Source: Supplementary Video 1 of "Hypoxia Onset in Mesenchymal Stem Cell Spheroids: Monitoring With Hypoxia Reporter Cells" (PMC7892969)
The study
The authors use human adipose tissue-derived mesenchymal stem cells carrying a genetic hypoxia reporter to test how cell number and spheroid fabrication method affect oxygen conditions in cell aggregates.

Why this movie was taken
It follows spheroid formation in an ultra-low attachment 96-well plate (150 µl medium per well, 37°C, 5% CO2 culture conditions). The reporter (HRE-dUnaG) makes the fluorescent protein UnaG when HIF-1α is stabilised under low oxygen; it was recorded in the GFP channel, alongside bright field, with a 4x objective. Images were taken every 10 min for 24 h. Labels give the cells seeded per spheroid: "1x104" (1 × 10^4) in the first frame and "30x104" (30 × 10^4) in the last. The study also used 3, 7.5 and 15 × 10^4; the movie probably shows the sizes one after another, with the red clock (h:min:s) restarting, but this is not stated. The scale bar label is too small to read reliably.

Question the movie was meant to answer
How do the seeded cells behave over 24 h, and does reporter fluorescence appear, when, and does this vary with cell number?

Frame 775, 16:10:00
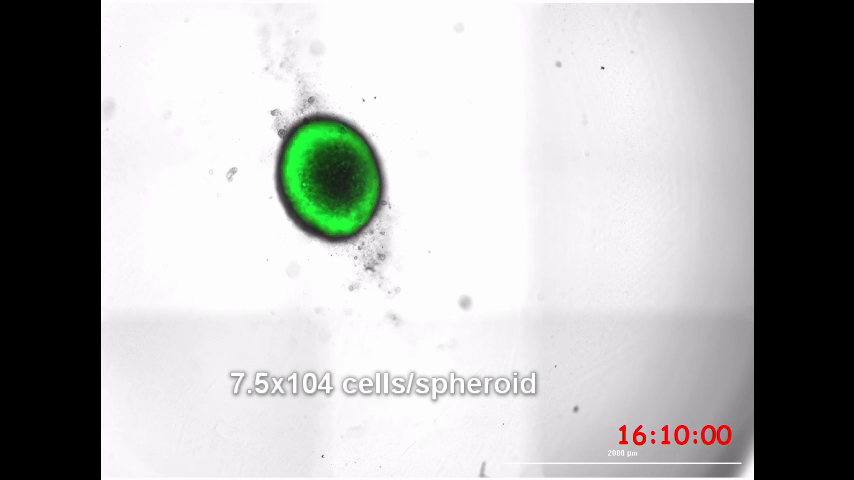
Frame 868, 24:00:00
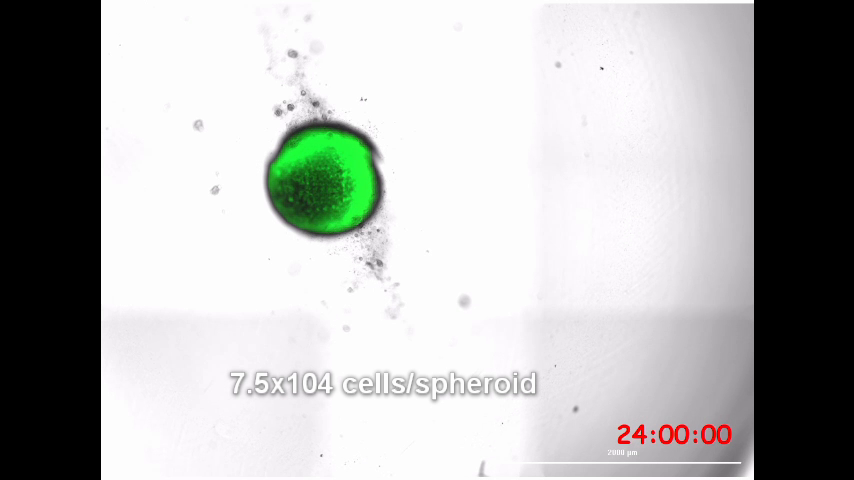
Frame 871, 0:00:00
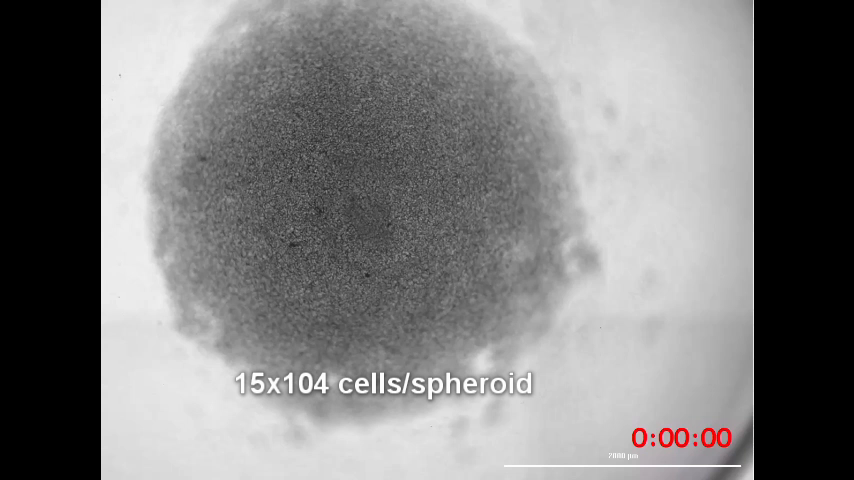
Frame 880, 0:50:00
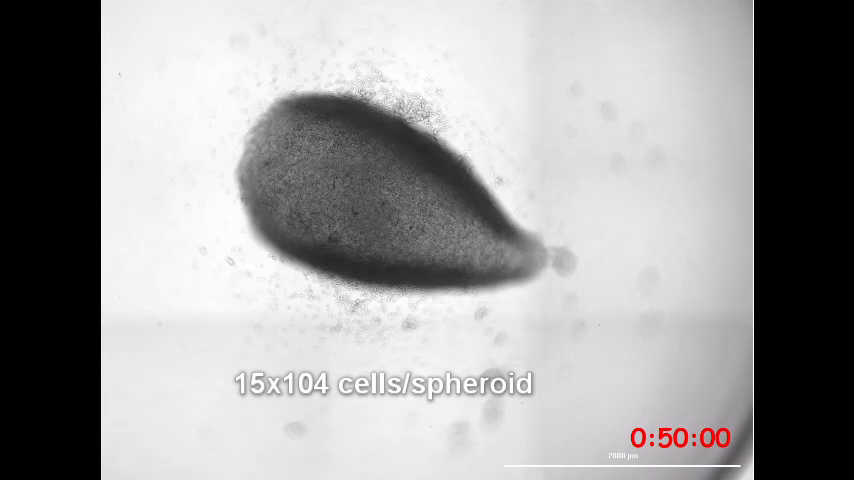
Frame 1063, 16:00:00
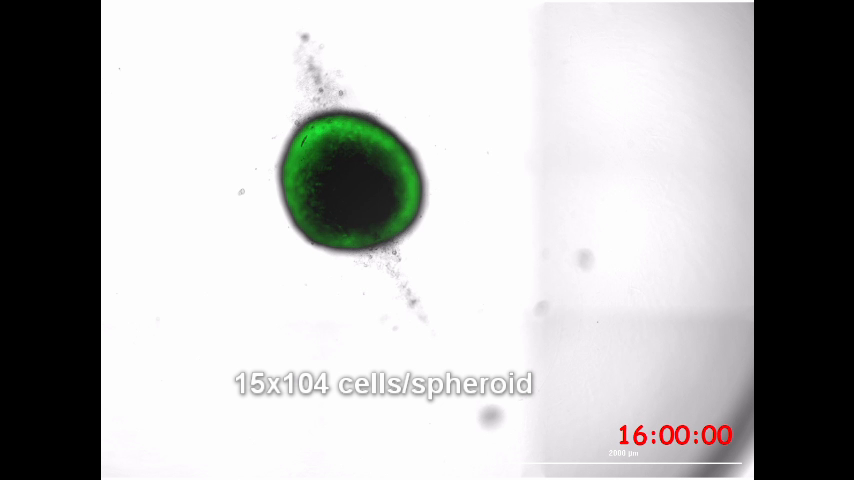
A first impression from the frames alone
The UnaG-dark 'core' may be a cap on the floor-facing pole, not a buried core. Seen: viewed from below, the dark zone is central for hours. After abrupt changes it lies against the free margin, at 7.5 × 10^4 by 24:00 and at 15 × 10^4 at 13:50 and 24:00, where the bright belt is interrupted. A buried, starved core should stay central from any angle. Known: oxygen enters still medium mainly from the air above, so the face on the well floor is probably the worst supplied. Inference: the ring is a belt around a silent bottom pole, seen end-on. At 15 × 10^4 the dark zone faces the camera again by 16:00 after the 10:30 event. This fits a pattern that re-forms with respect to the floor, or a body that rolls back. It would give the spheroid a gravity-aligned metabolic polarity that one-view imaging reads as a radial gradient.

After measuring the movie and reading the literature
Hypoxia-dark zone lies toward one face, not central
In both large stem-cell balls that tipped during filming (2 of 2), the patch without hypoxia signal slid to the edge and opened the glowing ring, so it lies toward one face of the ball, the face that had been on the well floor, and not in a centred, fully enclosed core.

A hypoxia reporter glowing in a ring around a dark middle is usually read as a starved core buried at the centre. Two spheroids in Video 1 turn while filmed and so test that reading. The decisive views (top, side, oriented sections, deliberate flips) do not exist.

The observation holds in 2 of 2 tipped spheroids. At 15 x10^4 cells the ring is nearly closed at about 10:15 (8% of the rim dark); by 10:30, 47% is dark and the dark zone lies against the left edge (images). At 7.5 x10^4 the zone jumps near 23:00 from 0.16 radii right to 0.29 left, and the weakest rim falls to 8% of the strongest. The 3 x10^4 spheroid shows no jump and its centre fills with green. Stitching faults at 787 and 844 do not explain views that persist.

A centred core wrapped in glowing tissue should keep a closed rim from any angle. The dark region therefore lies toward the face that had been on the floor (about 0.8). Whether it is a surface cap or an off-centre core just beneath is not resolved, and display clipping could hide a faint covering.

Whether the pattern follows the floor is much less sure (about 0.3). After the 10:30 tip the dark margin closed over 4 h (13 of 13 rows to 1 of 13) while right-belt texture moved -1.6 px, against +4.3 px for a simulated 5 deg roll-back. The raised flank brightened as the opposite inner belt dimmed. Against this, the second excursion did not recentre in about 8 h, so the count is 1 of 2. The right dark edge moved +6.6 px, as roll-back predicts, texture drifted vertically, and left-side texture was not tracked. Earlier coarse tracking gave conflicting sub-intervals.

The cause is untested. Limited supply from below is plausible: the authors note oxygen comes through the medium overlay, and hanging drops show filled green discs, in a thresholded display. A body-fixed asymmetry from sheet contraction remains a strong rival; Figure 2 shows an off-centre dark patch even in a hanging-drop spheroid.

The paper calls fluorescence evenly distributed at 7.5 x10^4 and larger and does not discuss the dark patch in its Figure 2A. Islet modelling already places the oxygen minimum below centre on an impermeable floor. What remains new is seeing a reporter-dark zone displaced by tipping in two live spheroids: a new case of a known kind.

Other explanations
1. Centred buried core in a closed shell (about 0.08). For: standard picture; limb brightening plus display clipping can turn a shell into a ring. Against: opened rim in 2 of 2 tipped bodies.
2. Off-centre dark region fixed in the body, set by packing or by the fold of the contracting sheet and not by the floor (about 0.4 as the reason for the asymmetry). For: no recentring in the second excursion; off-centre patches in Figure 2A 15 x10^4 and even hanging-drop 30 x10^4. Against: recentring after 10:30 with little surface motion. That the zone first faces the camera does not discriminate, since a centred core would too.
3. Roll-back of the body explains the one recentring (about 0.35). For: right dark edge +6.6 px, vertical drift, rounding. Against: right-belt texture did not follow.
4. General inward spread of reporter with time, as at 3 x10^4 (about 0.3 for the left-flank lighting). Against: the opposite inner belt dimmed.
5. Dead tissue (authors' suggestion for 15 and 30 x10^4). Compatible with the zone's middle; against it for the flank only if that flank lit up in place.
6. Stitching, focus or duplicated frames (below 0.05): faults exist but do not make the tipped views.

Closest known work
Nearest, opened: PMC11273363. Finite-element model of islets: on a non-permeable floor oxygen comes from all directions except the bottom, and the minimum lies 13 um below the centre of a 150 um islet; on a gas-permeable floor it moves to the apex. Same: floor-aligned oxygen asymmetry. Different: model, small islets, no reporter, no tipping. Left as new: the visible displacement of a reporter-dark zone in live spheroids on tipping (2 spheroids).
PMC2678100 (opened): oxygen model of islets in static culture and on a permeable floor.
PMC6627619 (opened): gas-permeable floor improves spheroid growth; no polarity in the passages read.
PMC5568442 (not opened): islet size and oxygen limit survival.
PMC7892969 (source, opened).
Eight searches returned no live hypoxia-reporter movie of this kind; they cover titles and abstracts of open papers only.

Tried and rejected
Two segmentations locked onto the video border and were discarded. Whole-pixel tracking was replaced: in a check it read a simulated 5 deg roll as zero, and real sub-intervals disagreed (-5.5 px for 1000-1030, +3.6 px for 1030-1054). Sub-pixel tracking recovered simulated rolls of 5-15 deg, but the real match quality was lower (0.91 against 0.97-0.98). The dark 'fibre' did not follow the tip and was not used as a marker. Video 2 is a weak control.

